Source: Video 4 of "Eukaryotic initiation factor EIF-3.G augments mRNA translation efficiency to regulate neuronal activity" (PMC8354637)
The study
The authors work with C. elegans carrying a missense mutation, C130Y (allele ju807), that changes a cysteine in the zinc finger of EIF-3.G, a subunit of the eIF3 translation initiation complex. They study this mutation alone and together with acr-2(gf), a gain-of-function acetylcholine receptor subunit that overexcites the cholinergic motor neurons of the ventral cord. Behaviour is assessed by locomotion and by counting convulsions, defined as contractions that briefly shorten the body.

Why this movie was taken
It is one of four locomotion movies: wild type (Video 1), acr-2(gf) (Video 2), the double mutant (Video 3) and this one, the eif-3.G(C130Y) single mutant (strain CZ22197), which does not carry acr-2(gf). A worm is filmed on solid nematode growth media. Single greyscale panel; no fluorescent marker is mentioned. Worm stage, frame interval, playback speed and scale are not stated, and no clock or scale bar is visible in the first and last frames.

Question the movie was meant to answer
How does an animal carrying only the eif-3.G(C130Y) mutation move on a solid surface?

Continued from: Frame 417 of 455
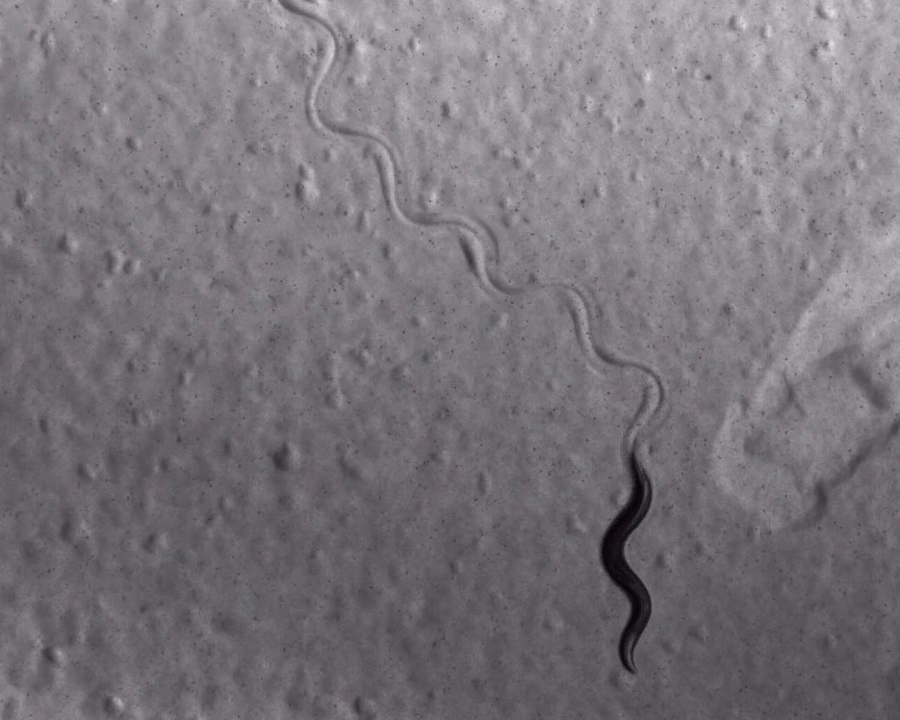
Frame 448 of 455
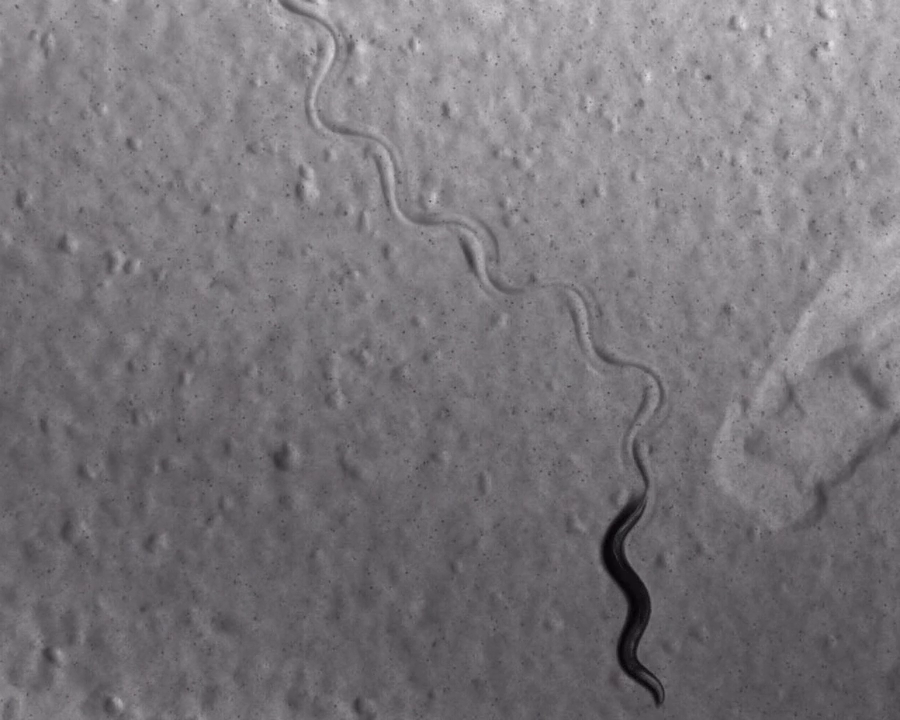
The mutant completes the head swing that its tip had just begun, still passing its wave back in order. The worm pushes forward as the head extends to the opposite side, and the tip then starts to curl back. It gains a little under a fifth of its length in all, close to its rate over earlier intervals.

The mid-body bend stays almost fixed on the agar and now lies in the rear half, while the bend ahead of it reaches mid-body. Head and neck muscles thus probably keep alternating while the trunk relays earlier bends, as posterior-propagating B-type drive would predict. The tail's newest groove looks less divided than at the deep turn, suggesting that its slip is greater on sharp bends.

No shortening is apparent. In the frames seen, C130Y alone leaves forward crawling and steering basically intact without visible convulsion, although one worm without a time scale cannot exclude a mild speed defect.

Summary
The worm crawls because its head circuit starts alternating bends and the ventral cord passes them tailward. From other work, cholinergic motor neurons contract one side while GABAergic neurons relax the other (PMC2787625), and B-type neurons are thought to couple each region to the bend ahead. Agar contact turns this wave into thrust.

The mutant starts in an ordered S-shape (frame 1) and crawls forward without stopping to frame 448, each bend staying nearly fixed on the agar as the body slides through it. Its head changes sides about twelve times at fairly regular intervals. By frame 296, one deep bend turns its heading by roughly 45°; the following bends are shallower. Near frame 365 the head hooks just as sharply, but that bend relaxes as it passes back and the new heading holds. In all the worm advances a little over three body lengths, without visible backing or convulsion. The file repeats each of about 46 distinct pictures for some ten frames, so apparent halts are not pauses by the worm, and the frame interval is unknown.

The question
The eif-3.G(C130Y) single mutant crawls forward steadily with ordered, alternating bends, and can steer. Frames 1, 62, 296 and 448 show the posture and advance; the continuous groove in frames 296 and 448 records repeated waves. Body length in the sharp pictures never drops by more than about 4%, so no picture shows the two-sided shortening of a convulsion. C130Y alone therefore does not grossly disrupt crawling in this animal. The wild-type worm of Video 1 crawls much the same way, covering about three body lengths in a file of similar length. The acr-2(gf) worm of Video 2 advances far less and coils its head. A later study likewise describes such eif-3.G mutants as moving indistinguishably from wild type (PMC11184513).

The movie answers the question clearly for basic forward movement, but only partly overall. It shows one worm without a time scale, so mild changes in speed or bend shape remain possible. A convulsion falling between pictures, or a tiny one in the blurred views near frames 111 and 193, could be missed. Nor can this movie alone test whether C130Y suppresses acr-2(gf).

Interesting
1. The mutant's advance is nearly constant, about 0.72 body length per 100 file frames against about 0.66 for the wild-type worm, with head reversals about every 34 and 37 file frames. If both were recorded and played at the same rate, forward drive is not visibly weakened. Confidence is moderate for steadiness and low for the comparison, with one worm each. The mutant's trunk bends are also somewhat deeper; timestamped tracking of many worms would show whether that is real.

2. Two head hooks of similar sharpness had different outcomes: the one before frame 296 stayed deep in the trunk and turned the worm, while the one near frame 365 relaxed and did not. Trunk muscles or their proprioceptive drive may decide whether a head swing becomes a turn. The turn happened near a disturbed patch of agar, but avoidance is a guess. Repeated approaches to marked or smooth patches, with calcium imaging of head and B-type motor neurons, could test both ideas.

3. Twin grooves show the tail cutting inside the trunk's path, most clearly at sharp bends (frames 296 and 448). The posterior muscles may bend less, or the thin tail may simply slip mechanically. The wild-type worm also leaves multiple groove lines at its bends, so an effect of C130Y is unlikely. Curvature measurements on agar of different stiffness would separate the two explanations.

